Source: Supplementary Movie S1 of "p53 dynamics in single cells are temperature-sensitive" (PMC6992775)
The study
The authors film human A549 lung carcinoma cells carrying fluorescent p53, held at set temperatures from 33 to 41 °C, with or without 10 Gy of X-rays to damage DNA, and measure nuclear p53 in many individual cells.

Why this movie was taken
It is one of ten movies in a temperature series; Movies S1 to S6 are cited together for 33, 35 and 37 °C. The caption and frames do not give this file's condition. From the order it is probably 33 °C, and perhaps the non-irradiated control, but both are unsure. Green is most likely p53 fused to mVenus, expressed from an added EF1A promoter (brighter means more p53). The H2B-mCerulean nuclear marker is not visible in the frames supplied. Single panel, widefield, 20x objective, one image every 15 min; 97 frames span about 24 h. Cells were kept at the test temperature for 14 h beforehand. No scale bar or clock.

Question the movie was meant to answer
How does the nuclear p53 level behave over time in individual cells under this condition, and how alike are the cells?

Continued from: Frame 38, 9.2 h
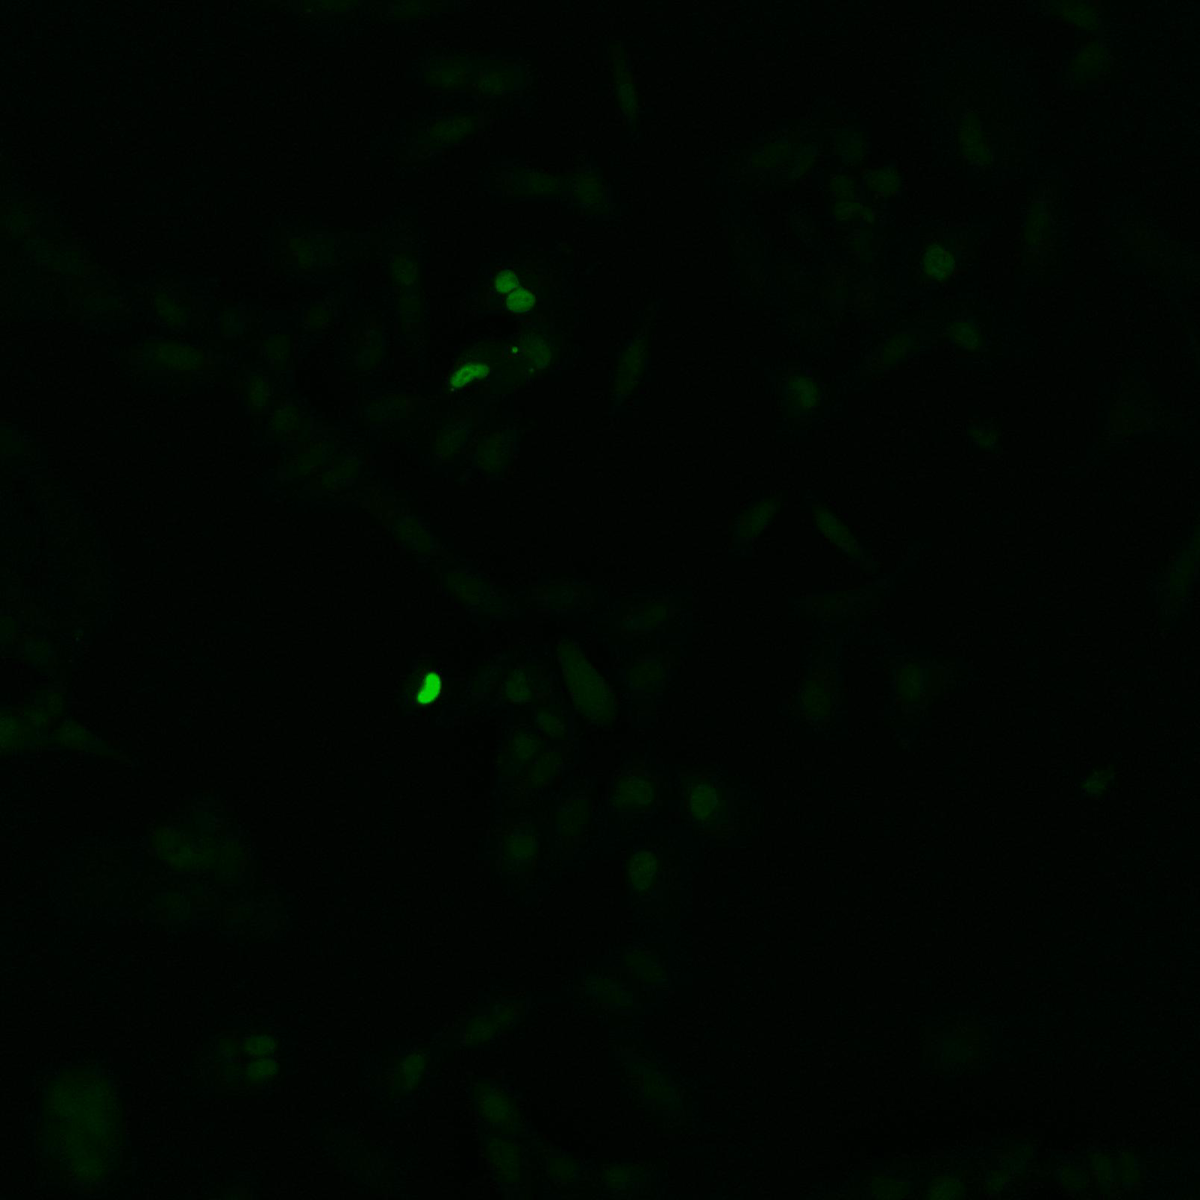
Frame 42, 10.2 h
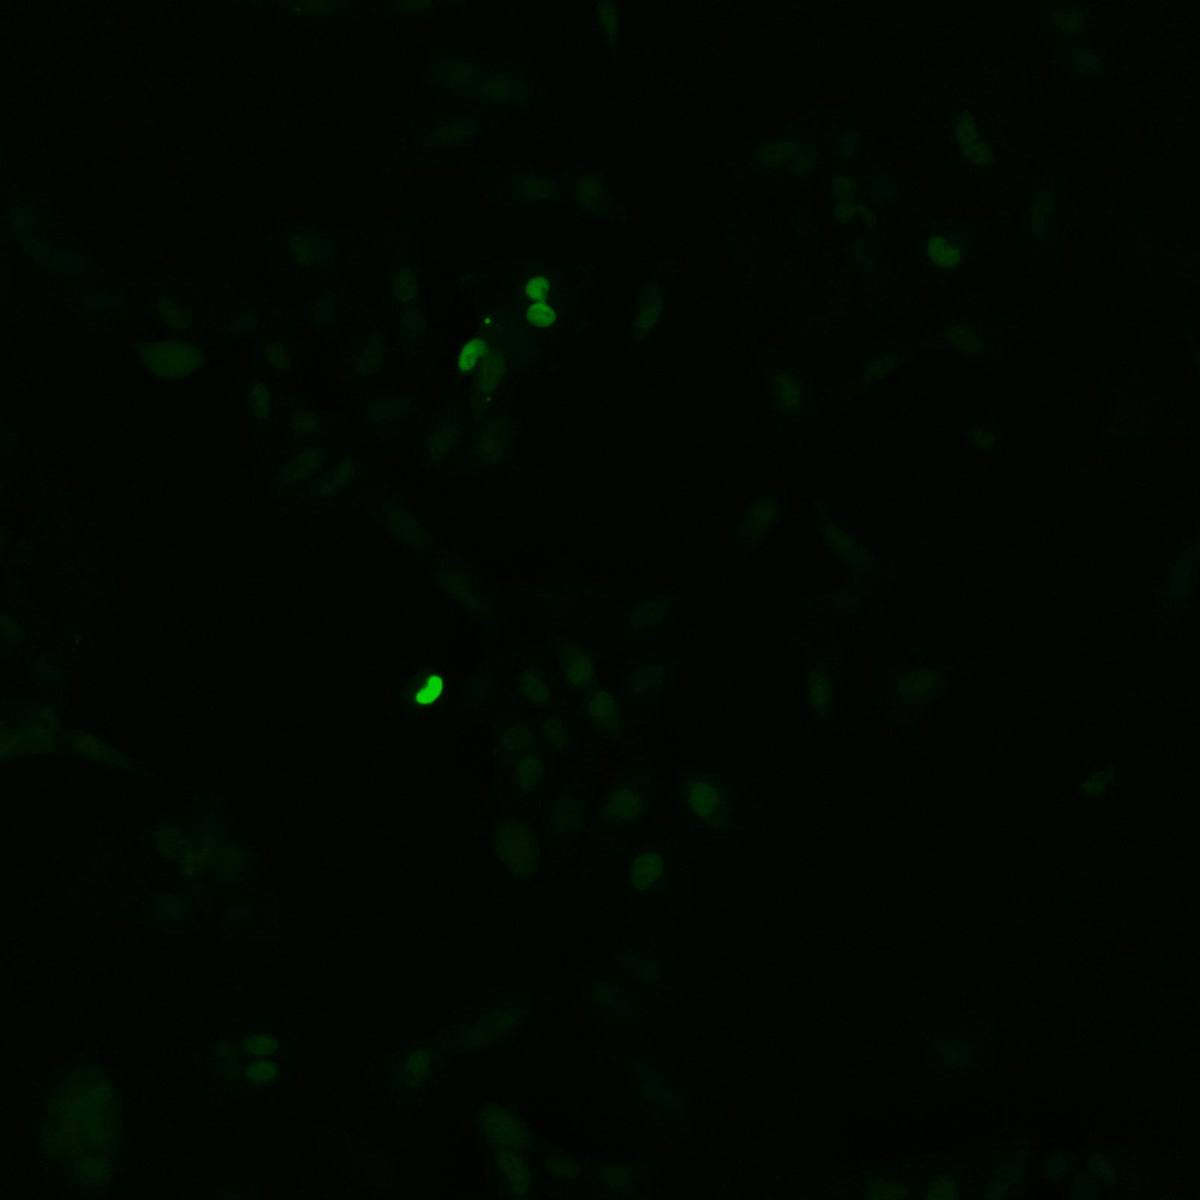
The elongated cell near the brightest one completes mitosis, confirming the earlier guess about its diffuse p53. It shortens and rounds by 9.5 h and is two round daughters by 9.8 h. By 10.2 h they have spread and dimmed, with signal stronger toward their centres, so p53 is probably being re-imported as their nuclear envelopes re-form. Two more low-p53 cells, one far to the side of the cluster and one below these daughters, swell into smooth, evenly filled ovals by 10.2 h and are probably entering mitosis.

High-p53 cells do not divide. The brightest nucleus only bends and turns, still at the image's ceiling. The paired bodies move together, which favours a binucleate cell, although a thin link is possible, and both are slowly gaining p53. The distant pinched nucleus has turned upward again: from its trough near 9.2 h it gains more than half by 10.2 h and shows clear lobes once more. Its area stays the same, so p53 is probably accumulating again after degradation, the start of a third rise.

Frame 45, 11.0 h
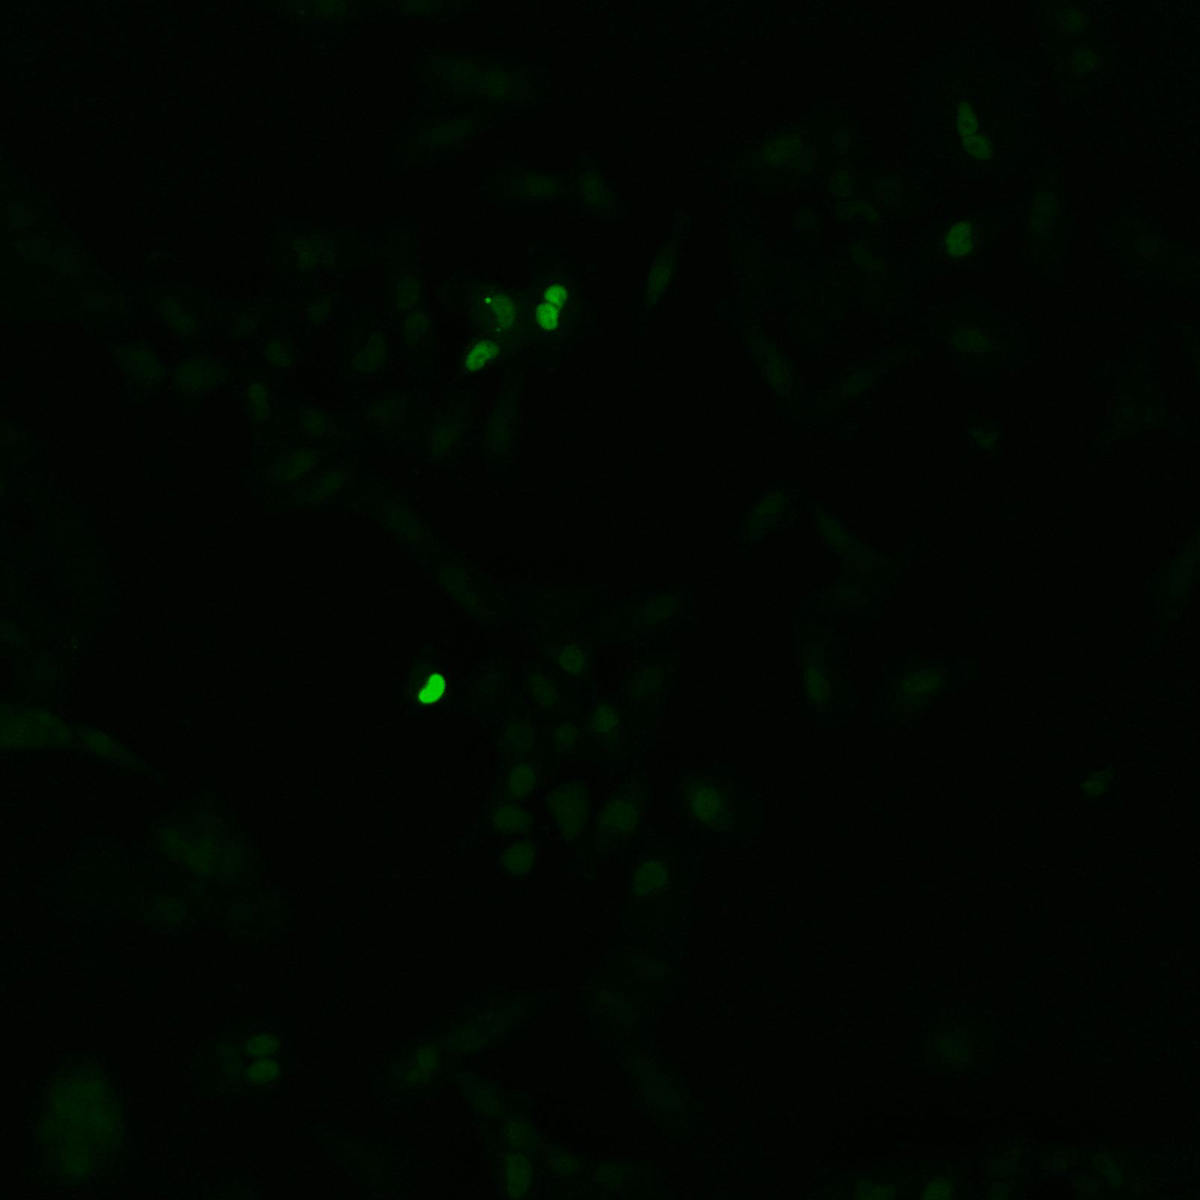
Both cells suspected of entering mitosis at 10.2 h complete it, confirming that their smooth, even p53 signal marked mitotic cells. The one far to the side of the cluster is pinching in two at 10.5 h, and its daughters have spread and dimmed by 10.8 h. The one below the earlier daughters rounds up further and splits between 10.8 and 11.0 h. A third low-p53 cell, near the lower edge, also appears to divide by 10.5 h. Their dimming again fits flattening and dilution more than sudden p53 destruction.

Non-dividing cells are gaining p53 by separate routes. The distant pinched nucleus climbs by about three quarters within the interval at unchanged area, continuing its third rise. The speck-bearing nucleus slides past its bright neighbour with its specks and emerges by 11.0 h clearly brighter than before they overlapped, so it too is probably accumulating p53 again. The paired bodies, turning together while touching, keep climbing steadily without the falls seen in those two; slow destruction or strong supply could do this. The brightest nucleus remains at the image's ceiling, where small changes would be hidden.

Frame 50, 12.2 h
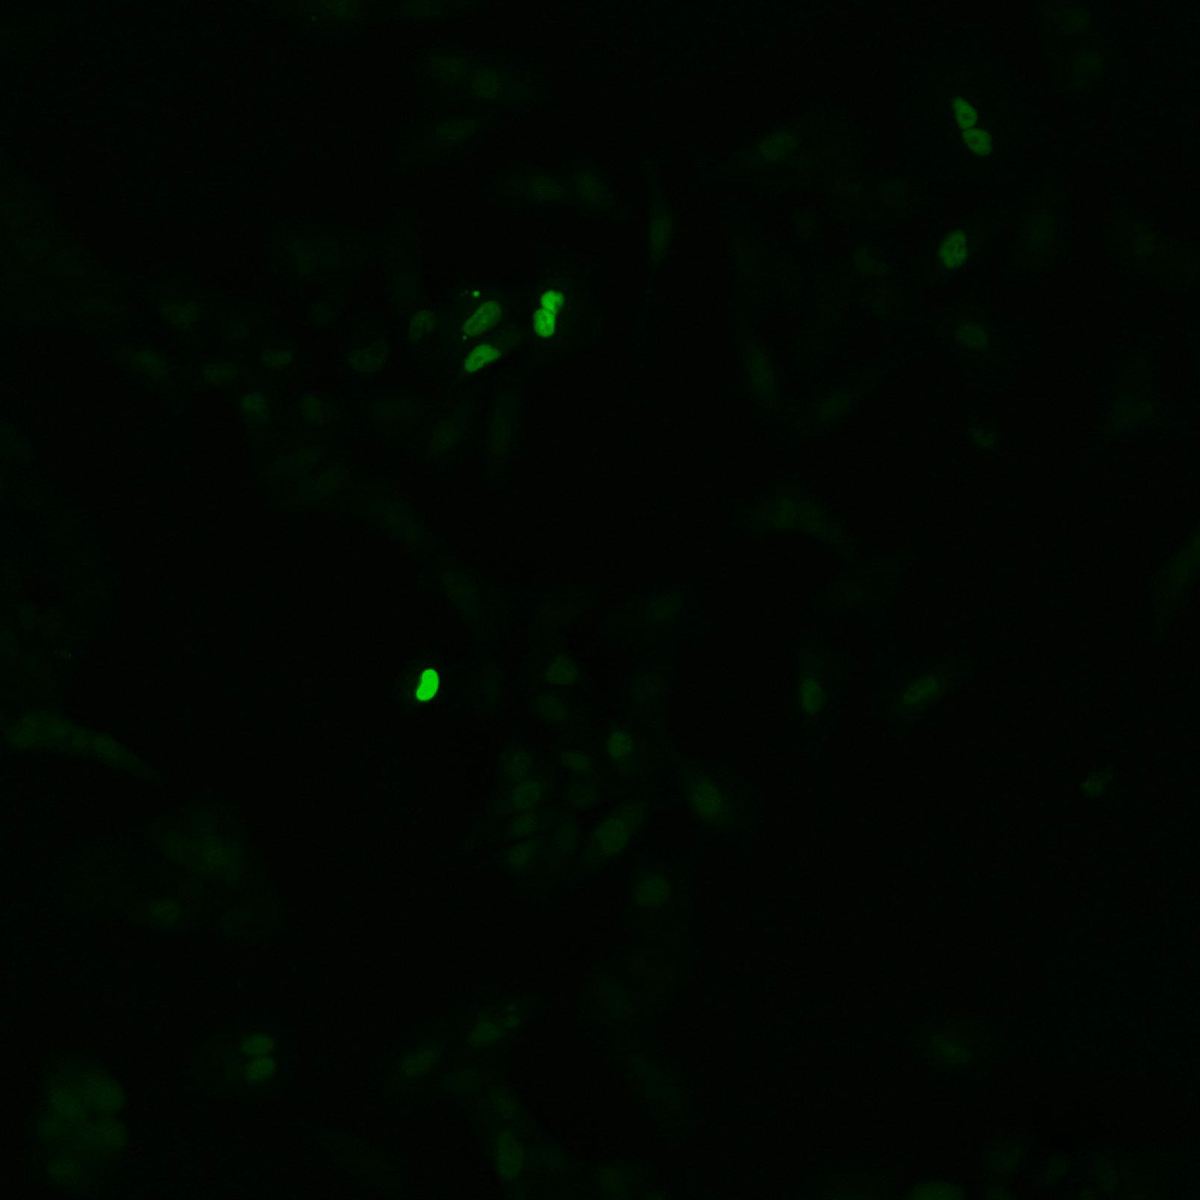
P53 rises again in both cells that had lost it. The distant pinched nucleus reaches a third peak near 12.2 h, about 5.5 h after the second and higher than it, at nearly constant area. That spacing fits repeated p53-MDM2 pulses; in other work such pulses arise spontaneously and out of step in unstressed cells (PMC3218058). The speck-bearing nucleus, broad and blurred at 11.0 h, becomes a distinct, elongated body by about 11.5 h and stays bright through 12.2 h. Its signal, summed over the nucleus, is well above that of its dim phase, so compaction alone cannot account for the recovery, although reshaping sharpens it. A nucleus near the pinched one is also bright, and a faint nucleus on the far side of the speck-bearing cell is becoming clearer.

Among the low-p53 cells below the brightest one, an angular cell rounds by 11.2 h, is splitting by 11.5 h and is two dim daughters by 11.8 h. Recent daughters beside it flatten and fade too, so cycling continues. The brightest nucleus stays at the image's ceiling. The paired bodies stay together and still gain p53. The pinched nucleus now looks like two bodies meeting at a narrow waist, so it could be binucleate.

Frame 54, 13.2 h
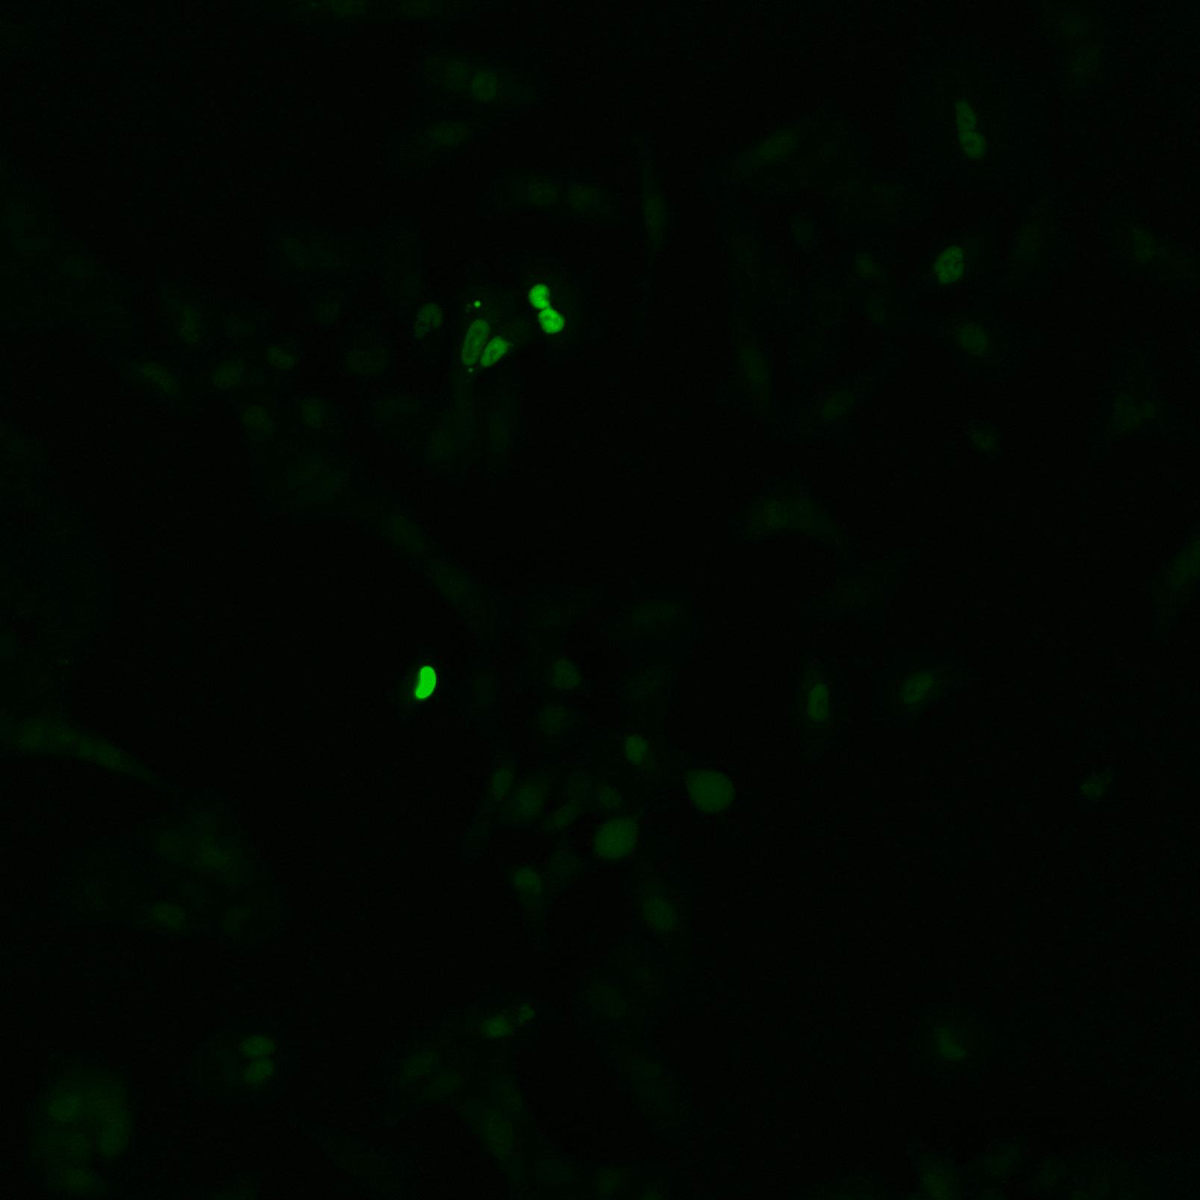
Two more low-p53 cells below the brightest one are probably entering mitosis. A spindle-shaped cell widens by 13.0 h and is a smooth, evenly filled ball by 13.2 h, while its neighbour on the outer edge of the group swells within the last 15 min. Loss of a distinct nucleus fits p53 spreading after envelope breakdown, and the brighter look fits thickening; neither cell has split yet.

Non-dividing cells show no shared p53 change. The distant pinched nucleus loses over 40% of its p53 through the hour, mostly toward the end, at nearly constant area. This is its third fall after a peak, so degradation is now the better reading. The speck-bearing nucleus holds its regained p53 as its bright neighbour slides alongside, and the faint nucleus on its far side keeps brightening. The paired bodies swing around each other, meet only at a narrow point and go on gaining p53 equally, as expected for two nuclei, or two linked lobes, sharing one cytoplasm. The brightest nucleus remains at the image's ceiling, which supports sustained high p53 but could hide small swings.

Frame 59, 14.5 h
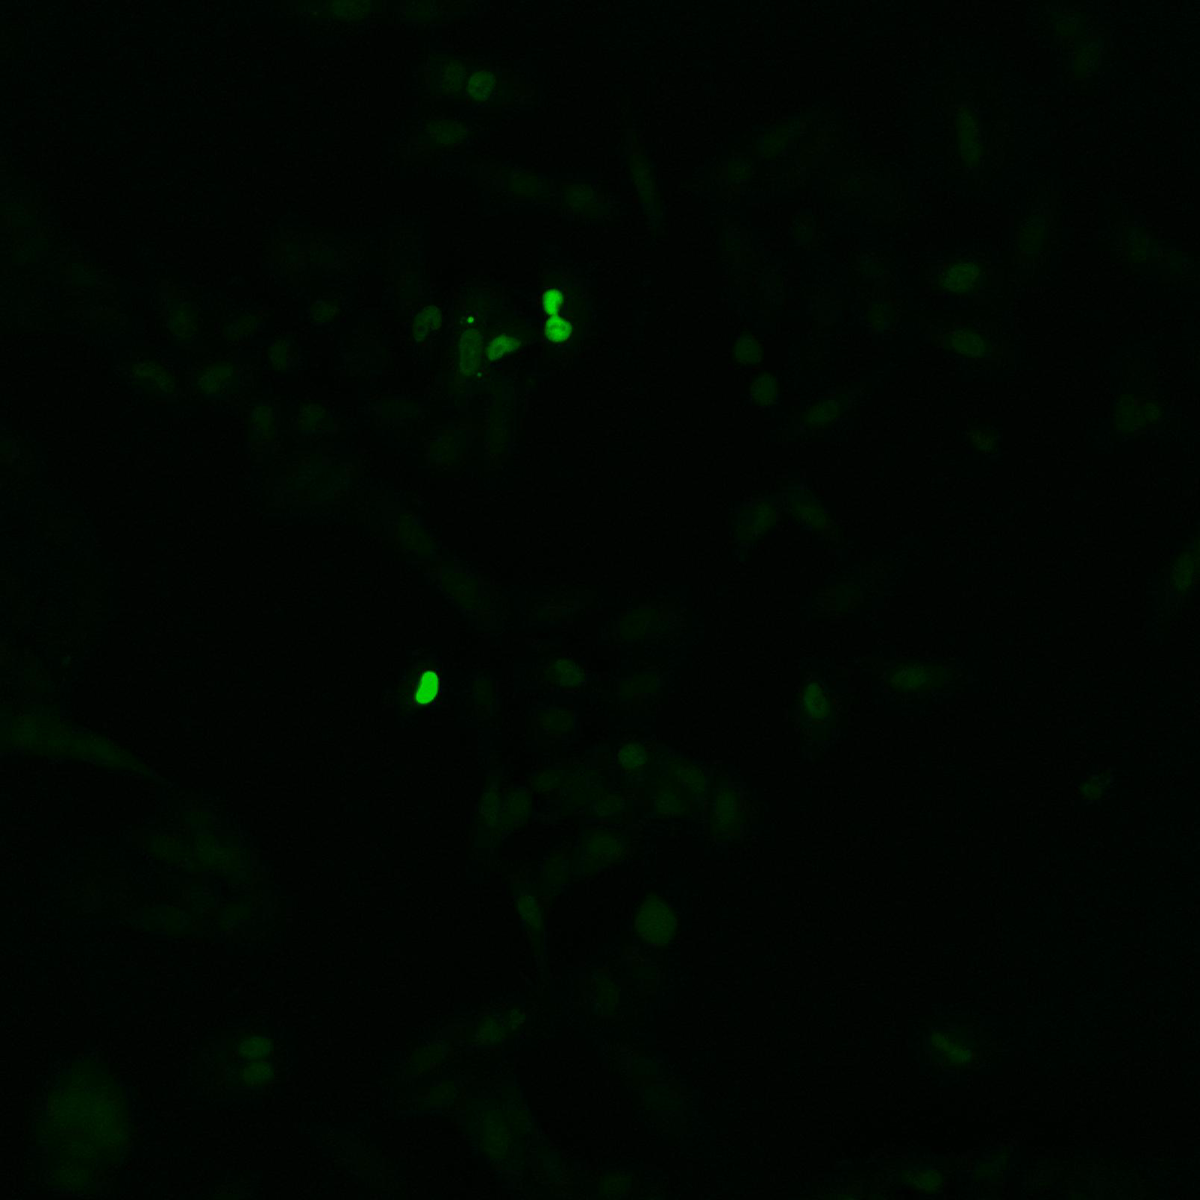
Low-p53 cells keep completing mitosis, and both suspected at 13.2 h divide: the former spindle-shaped cell by 13.5 h, and the outer one by 13.8 h. Between the cluster and the distant pinched nucleus, one cell rounds by 13.8 h and splits by 14.0 h; another widens from a thin spindle at 14.0 h, is a full oval at 14.2 h and two daughters by 14.5 h. A further cell below the divided group rounds up by 14.5 h, probably entering mitosis.

Nuclear p53 falls in some non-dividing cells and rises in others. The speck-bearing nucleus dims gradually while its specks persist. The pinched nucleus falls to about a quarter of its 12.2 h peak at the same area, completing a third pulse, and its nearest bright neighbour fades too; degradation is the simplest cause. Meanwhile one nucleus of a pair above the cluster nearly doubles in brightness, and the formerly faint nucleus beyond the speck-bearing cell also gains p53, so no shared change appears. The brightest nucleus remains at the image's ceiling. The paired bodies, joined at a narrow point, continue their slow climb.

